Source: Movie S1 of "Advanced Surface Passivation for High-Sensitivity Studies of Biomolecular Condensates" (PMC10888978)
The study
The authors coat hydrophobic glass with a self-assembled layer of the surfactant Pluronic F127 (PF127) and test it as a surface for imaging condensates, the droplets that purified proteins form by phase separation in vitro. There are no cells. The condensates here are made of two engineered multivalent proteins, polySUMO and polySIM.

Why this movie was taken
It records how condensates behave on PF127-treated glass, as background to work on imaging methods that are sensitive to movement. Red is fluorescently labelled protein (probably Atto 647N-polySIM, mixed with unlabelled protein; the legend does not say). Rectangular areas are photobleached in condensates as visible marks, so dark areas inside a droplet can be bleached protein. Two panels are shown side by side; they are unlabelled apart from clock and scale bar, and are probably two fields of the same condition. The printed clock runs from 0.00 to 380.36 s, with about 75 distinct frames, so roughly 5 s apart. Scale bar 5 µm.

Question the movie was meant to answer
How do the condensates, and the marks bleached into them, behave over time on this surface?

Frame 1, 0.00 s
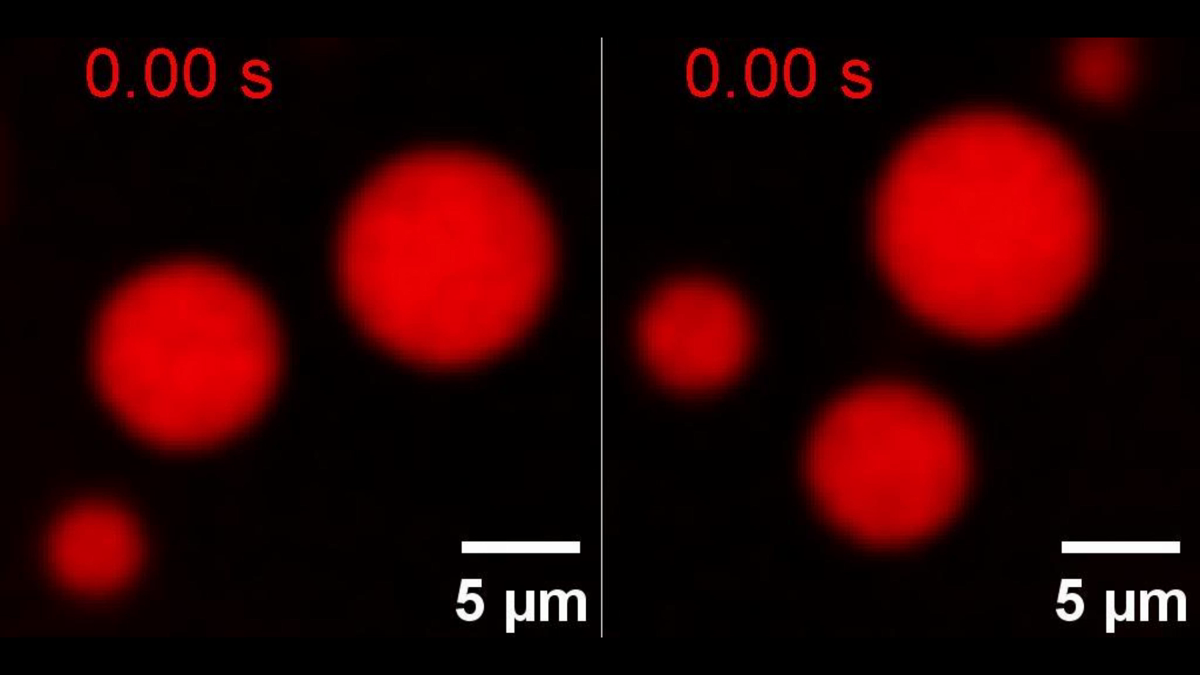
Each condensate is a dense droplet of polySUMO and polySIM, two chains of repeated binding modules. In other work, many individually weak SUMO–SIM contacts crosslink such chains into a network that separates from the dilute solution. Because each contact can break and re-form, the molecules can rearrange, while interfacial tension pulls the droplet round. Beneath them, PF127 should anchor to the hydrophobic glass by its middle block and extend hydrated PEO chains into the water, limiting protein adhesion.

Bleaching destroys fluorophores but leaves the protein in place, so each mark will act as a tracer. A mark that blurs and fills in would report molecular exchange and diffusion; one that keeps its shape but turns or travels would report motion of the whole droplet, and so weak attachment to the surface.

At the start, both fields hold separate droplets about 3–10 µm across, with round outlines, as expected for relaxed liquid-like droplets, though one frame cannot show fluidity. Labelled protein is strongly concentrated inside and nearly undetectable outside. It fills each droplet evenly, with no bleached mark yet visible. The smallest droplets look dimmer, probably because the optical section catches less of them. Their mobility on the glass cannot yet be judged.

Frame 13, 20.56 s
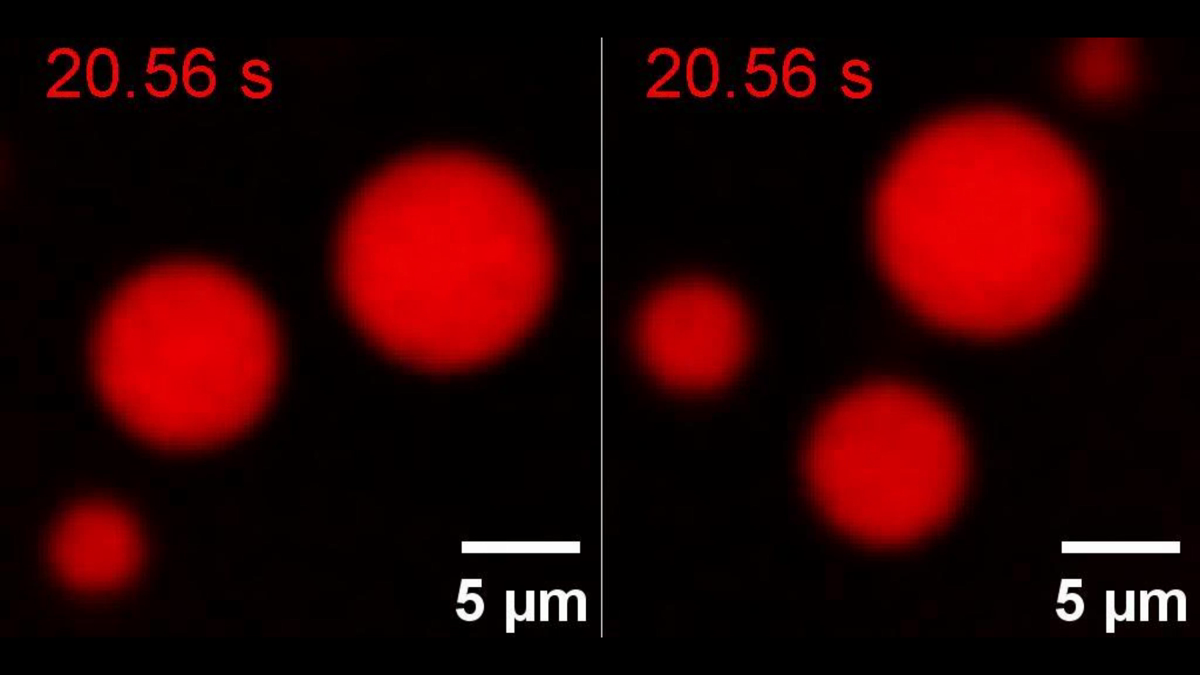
The condensates are essentially at rest in both fields. Over 20 s each keeps its size, round outline and place to within a few tenths of a micrometre, with no consistent drift. No droplets meet or fuse, so fluidity remains untested. Labelled protein stays evenly spread and about equally bright, so imaging itself bleaches little and there is still no mark to follow.

This stillness is informative. A freely suspended sphere of these sizes in water should wander roughly 2–3 µm in 20 s by thermal motion. Drag close to the glass would reduce that, but probably not enough to explain such small shifts. Some residual adhesion to the PF127 layer, or a more viscous surrounding solution, probably restrains them. Round outlines in this plane do not rule out a small sticking contact below. Rotation remains undetectable, because an evenly labelled sphere looks the same as it turns.

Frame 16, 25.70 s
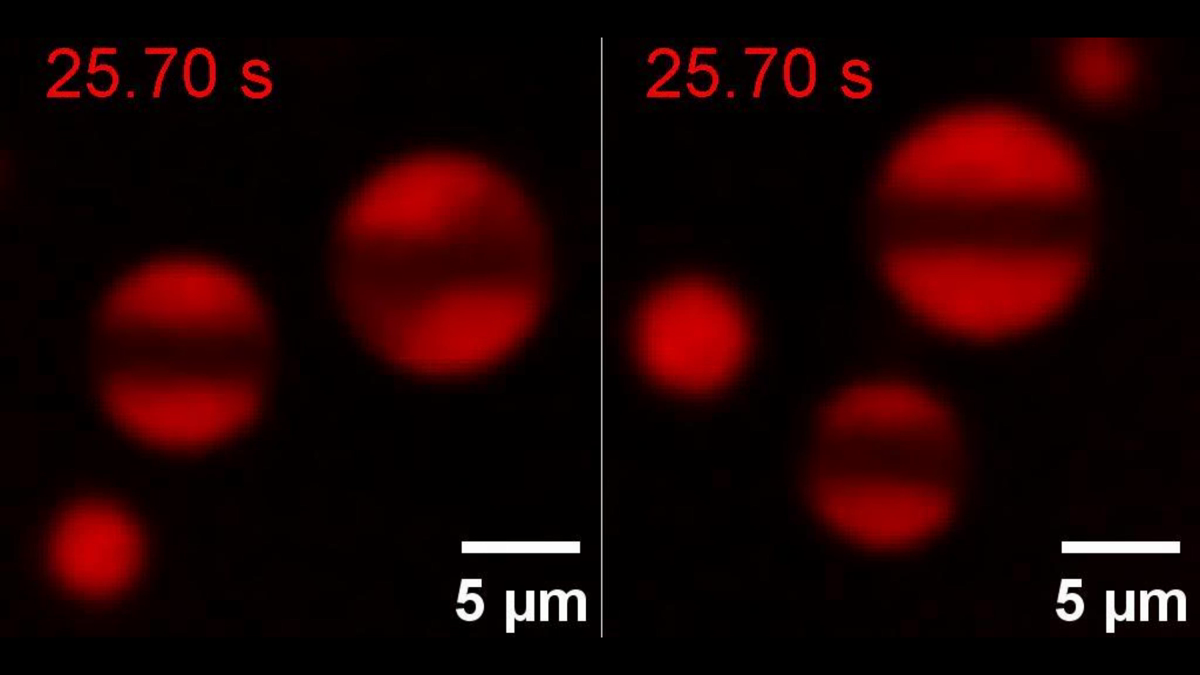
The laser has now destroyed fluorophores in a band about 2 µm wide across the four larger condensates. Their outlines stay round, so the dark stripes are bleached protein, not gaps. The small condensates without marks remain bright, so the dimmer caps of the marked ones are not general fading; stray bleaching or some early mixing could explain them.

Three bands are nearly straight, but the largest condensate in the left field carries a slanted, fan-like mark, with dimmed protein swept beyond the band on opposite sides at its two ends. Probably this droplet turned counterclockwise by a few tens of degrees during bleaching: protein bleached first was carried round while fresh protein entered the beam. Internal flow could give a similar pattern. The centre barely shifts, so it may be spinning in place. This weakens my earlier suggestion of adhesion for this droplet, though pivoting on a small contact remains possible.

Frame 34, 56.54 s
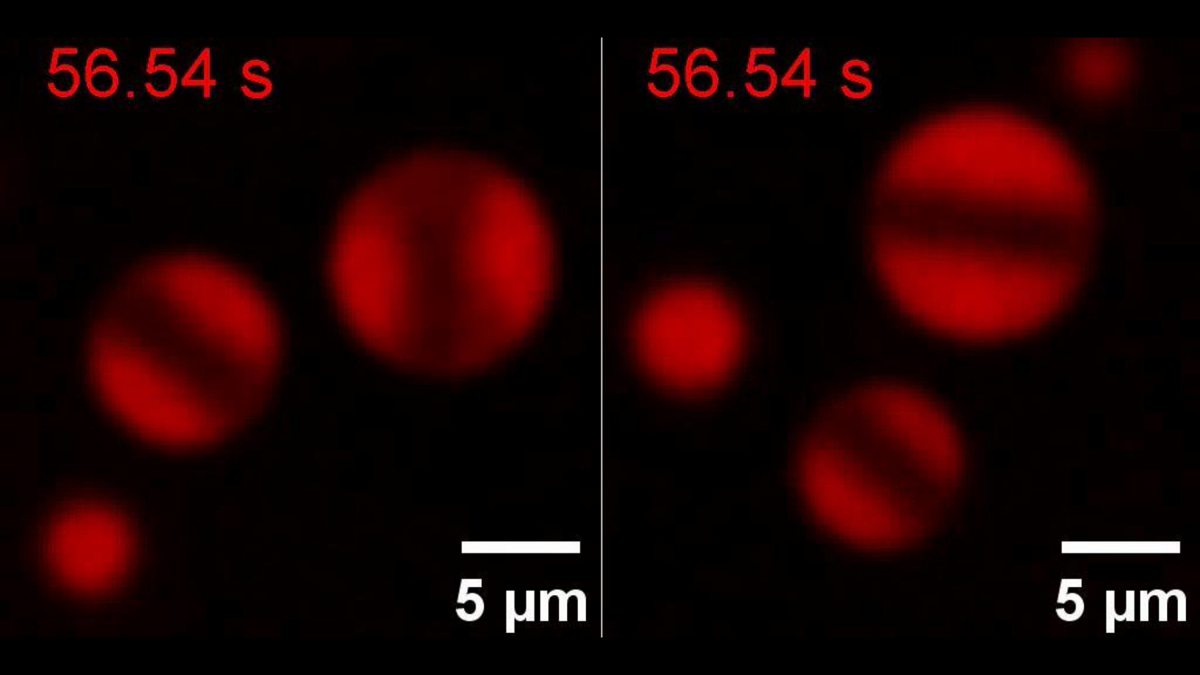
The condensates are turning on the PF127 surface, each almost in place. The largest one in the left field carries its mark from near horizontal to upright in about 10 s, seems to pause on a new slant, then reaches upright again. The smallest steps between frames imply roughly three-quarters of a counterclockwise turn, though a stripe looks the same after half a turn. Its neighbour swings clockwise, back, then clockwise again; in the right field the lower droplet turns about 35° clockwise and the large one only a few degrees.

The marks stay fairly straight while turning, which favours whole-droplet rotation over my alternative of internal flow. Broad adhesion now looks unlikely; a small pivoting contact could still limit travel. The fastest turning exceeds what I would expect from thermal motion in water, so local flow or an uneven push probably contributes.

The bands soften only slightly in 30 s, so labelled protein mixes slowly through the SUMO–SIM network.

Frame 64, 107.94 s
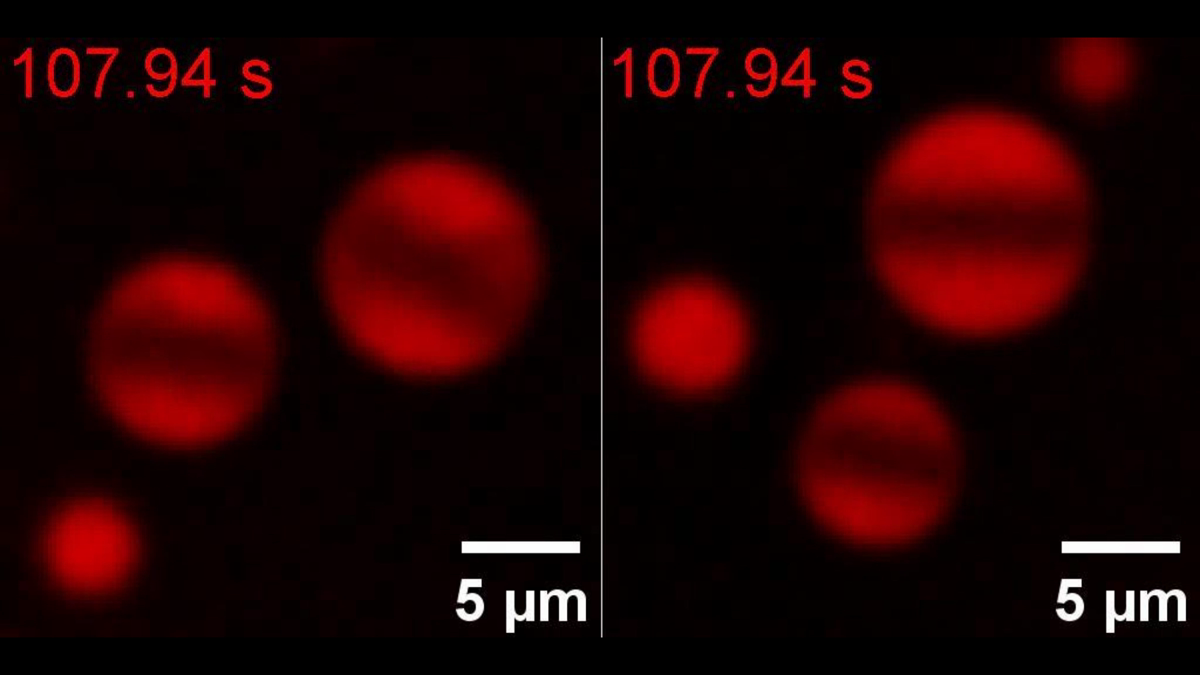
The largest condensate in the left field keeps spinning counterclockwise. After resting upright for about 5 s, its mark turns roughly 250° by 107.94 s, if each step is the smaller one a half-turn-symmetric stripe allows. I estimate thermal motion in water would give only about 25° over this interval, so a persistent torque is likely. Its source is unclear: the neighbour rocks back and forth by about 30°, which argues against one flow turning both alike.

The spinning droplet also shifts about 1 µm toward its neighbour, then partly back, so a fixed pivot now looks less likely.

In the right field, the lower condensate rocks clockwise, then counterclockwise, while the large one turns only a few degrees. That droplet is about as big as the spinner, so differing surface contact or local pushing, rather than size, probably sets the mobility.

The marks turn as units and blur further, most clearly in the spinner and the lower right droplet, but remain distinct about 80 s after bleaching, consistent with slow protein mixing.

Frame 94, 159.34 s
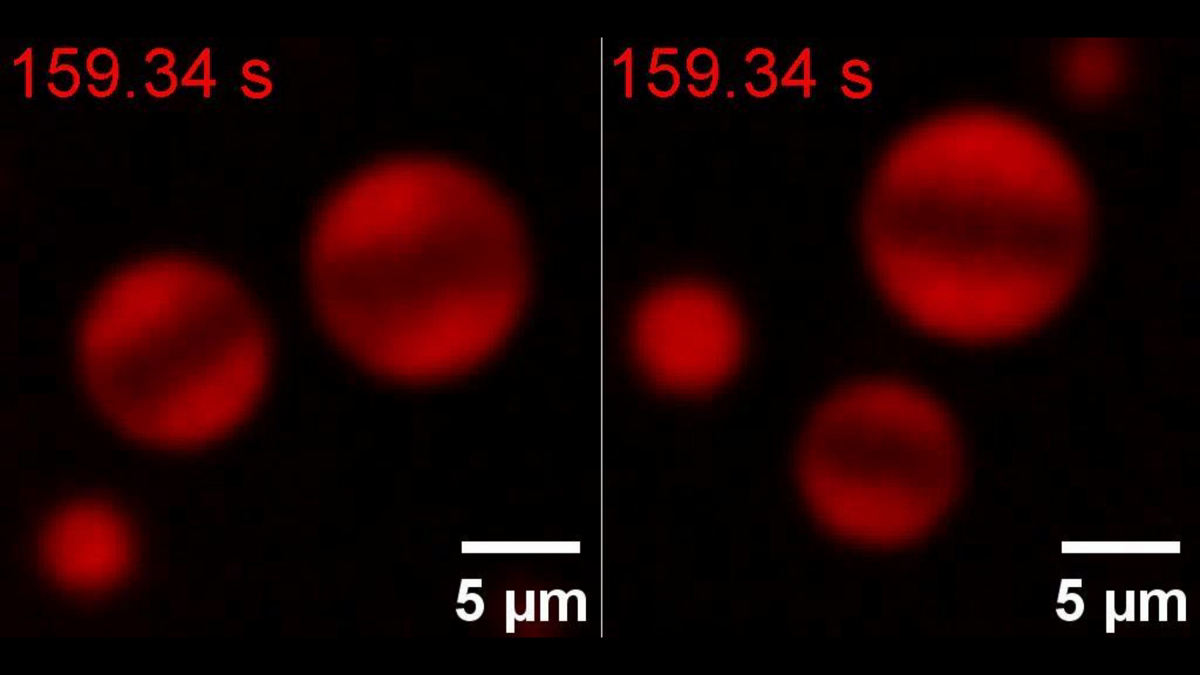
The largest left-field condensate still turns mainly counterclockwise, but now in bursts with stops and reversals. It tips about 30° counterclockwise, swings back about as far by 123 s, then turns about 80° counterclockwise in two steps by 133.64 s, taking each step as the smaller one. It rests for about 15 s, tips another 25°, and finally swings back about 60° clockwise between 154 and 159 s. Thermal motion in water would give only about 7° in each 5 s, so pushes beyond thermal motion probably act. Such abrupt stops and reversals weaken my steady-torque idea and fit irregular local fluid movement better, though that is a guess.

Its neighbour ends about 45° counterclockwise, mainly through turns at 113–118 s and 139–144 s. It makes the second while the large one rests, so they do not simply share one rotation. In the right field, the lower droplet rocks by up to nearly 30° within 5 s, while the large one tilts less than 10° clockwise, so mobility stays uneven.

The marks keep their straight form, and the largest droplet's mark loses almost no contrast over these 50 s. Marks surviving over two minutes support slow protein exchange within the network.

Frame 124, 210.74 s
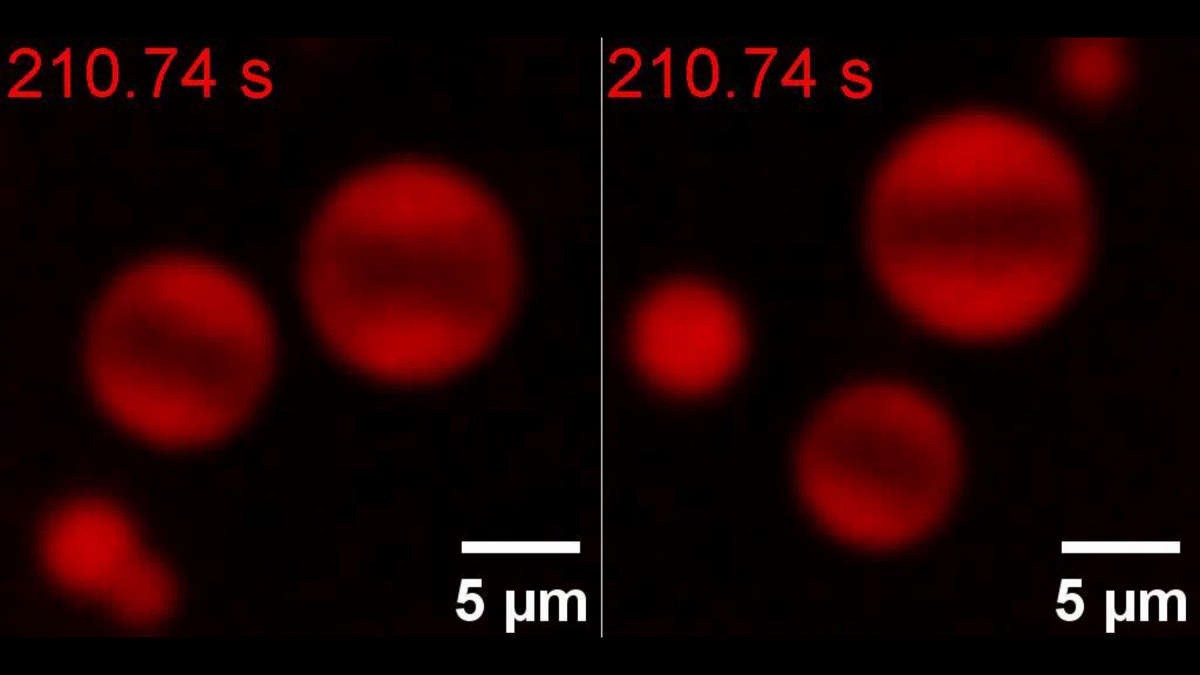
A small condensate moves freely near the PF127-treated glass and reaches a neighbour, so a droplet can travel here as well as spin. In the left field a droplet about 2–3 µm across crosses some 12 µm in 36 s. It dims and brightens on the way, so it probably also moves up and down through the optical section and may travel in the solution above the glass. Its zigzag path suggests thermal jitter, but the net distance is more than twice the typical thermal displacement in water, so local flow probably carries it too. By 205.60 s it meets the small unmarked condensate, and by 210.74 s it has swung part-way round it, still with a notch between them. They may touch but have not fused; overlap at different heights is also possible.

The two marked left condensates both turn clockwise, the larger by about 40° before 175 s and its neighbour by about 55° between 175 and 190 s, after which the neighbour rocks by about 20° each way. That stagger fits uneven local pushes. In the right field the lower droplet rocks, and the large one makes its largest turn so far, about 20° counterclockwise by 180 s, then settles back by about 10°. Over 20 s that is close to what thermal rotation alone could give.

The marks are softer but readable 185 s after bleaching, so protein still mixes slowly through the network.

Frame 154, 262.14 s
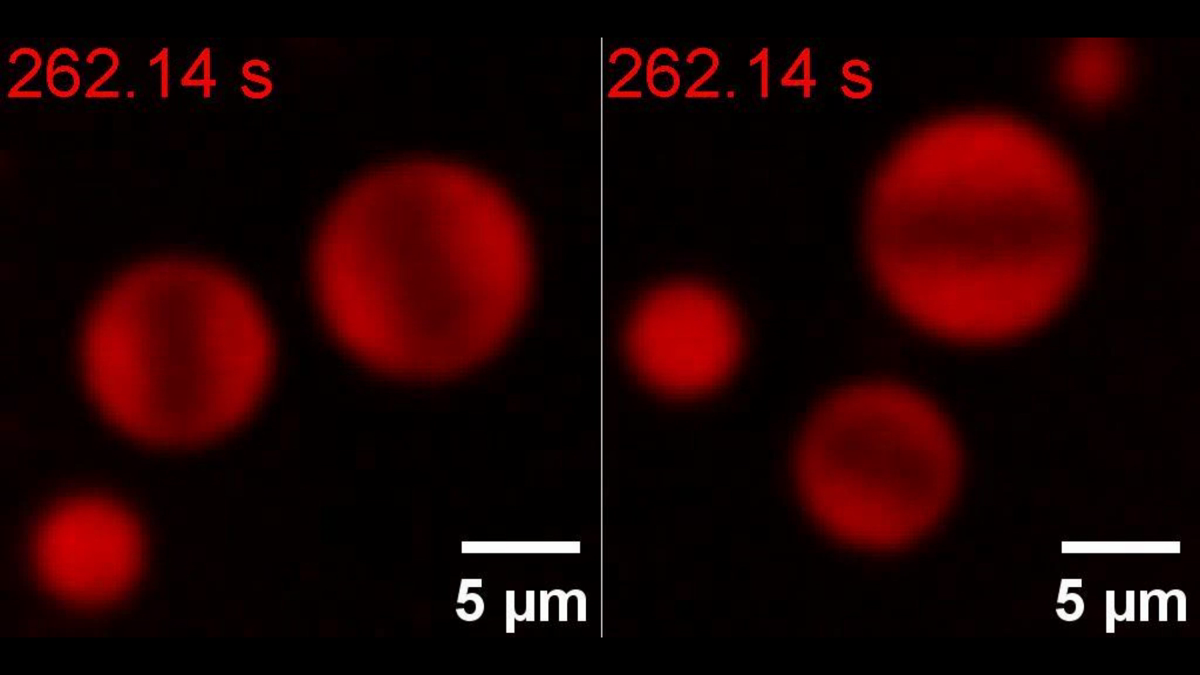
Two condensates fuse on the PF127 surface, the first direct sign in this movie that they are liquid. The notch between the small traveller and its neighbour fills by about 216 s, the pair is oval at 226 s, and a single round droplet remains by about 242 s. Its diameter grows from roughly 4.2 to 4.8 µm, about what pooling both volumes predicts, so real contact now explains the earlier overlap better than stacking at different heights.

Interfacial tension probably drives the rounding while SUMO–SIM bonds break and re-form to let the protein flow. Taking tens of seconds at this size suggests a viscous network, consistent with marks that remain readable about 235 s after bleaching.

In the left field, the smaller marked condensate turns about 70° clockwise, mainly at 216–242 s. The largest barely moves until 242 s, then turns about 80° clockwise by the smaller steps and shifts about 0.5 µm. Fusion flow might have nudged the former, but the latter turns after rounding is complete. The right-field condensates mostly hold their orientation.

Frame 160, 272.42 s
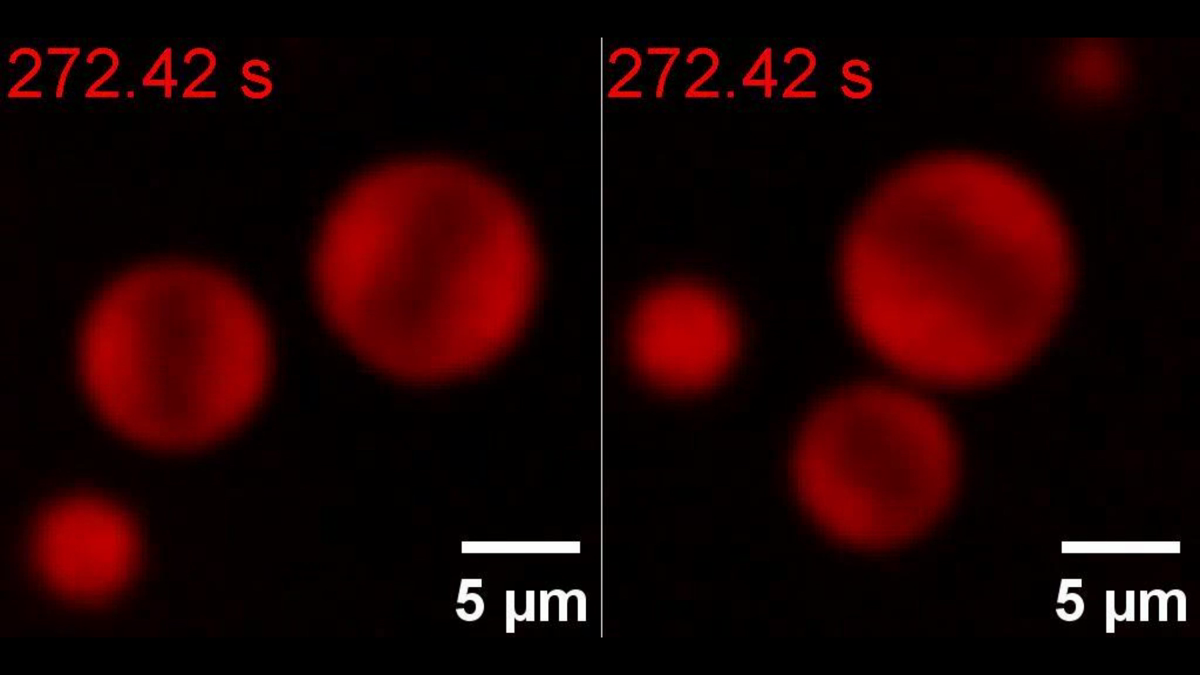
The largest right-field condensate breaks from its long near-stillness and slides toward the lower marked one, so its earlier immobility was not permanent anchoring. It creeps about 0.6 µm by 267.28 s, then travels roughly 1.6 µm in the next 5 s while its mark swings about 35° clockwise. The gap between the two shrinks from about 2.5 µm to 0.5 µm or less. Both outlines stay round with no bridge, so contact is uncertain and fusion has not begun.

The travel alone is only somewhat beyond thermal motion in water, but I would expect just 6–7° of turning in 5 s. A local flow or push is likely, perhaps with release from a weak surface contact. The lower droplet hardly shifts, though its faint mark seems to turn clockwise too.

In the left field, the largest droplet turns about 35° clockwise, mainly before 267 s, while its neighbour holds still, again suggesting local driving.

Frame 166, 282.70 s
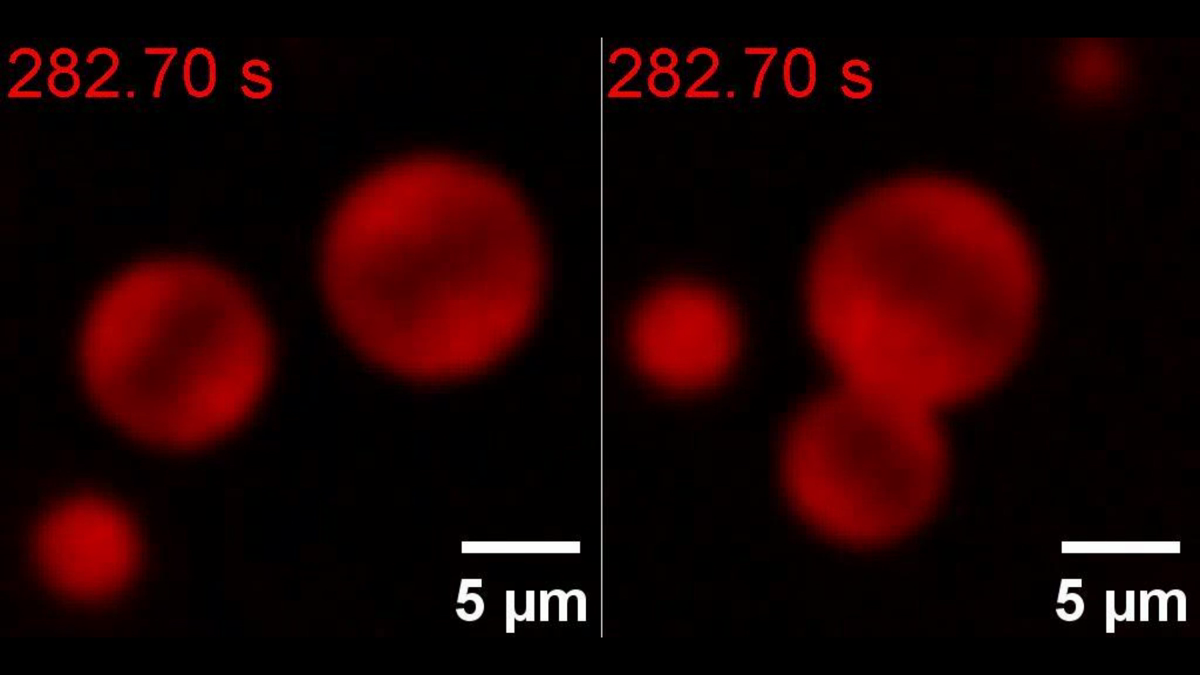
The two marked right-field condensates merge, and this time the bleached marks are there to trace the fusion. The larger one drifts on, and by 277.56 s the pair touch, with a dim seam still between them. By 282.70 s a neck about 3.5–4 µm wide joins them, their centres are about 7.9 µm apart, and both lobes stay round outside it.

Interfacial tension probably drives the neck's growth while SUMO–SIM contacts break and re-form. Bright, less-bleached protein from the larger droplet's near cap fills the neck, whereas both dark marks keep their slant and remain separate. Flow so far therefore seems concentrated near the junction, as expected in a viscous network, rather than stirring either interior.

In the left field both marked condensates turn clockwise: the largest by about 35° over the interval, its neighbour by about 40°, mostly after 277 s. They still rotate freely without touching, so PF127 leaves them mobile; whether one flow drives both remains open.

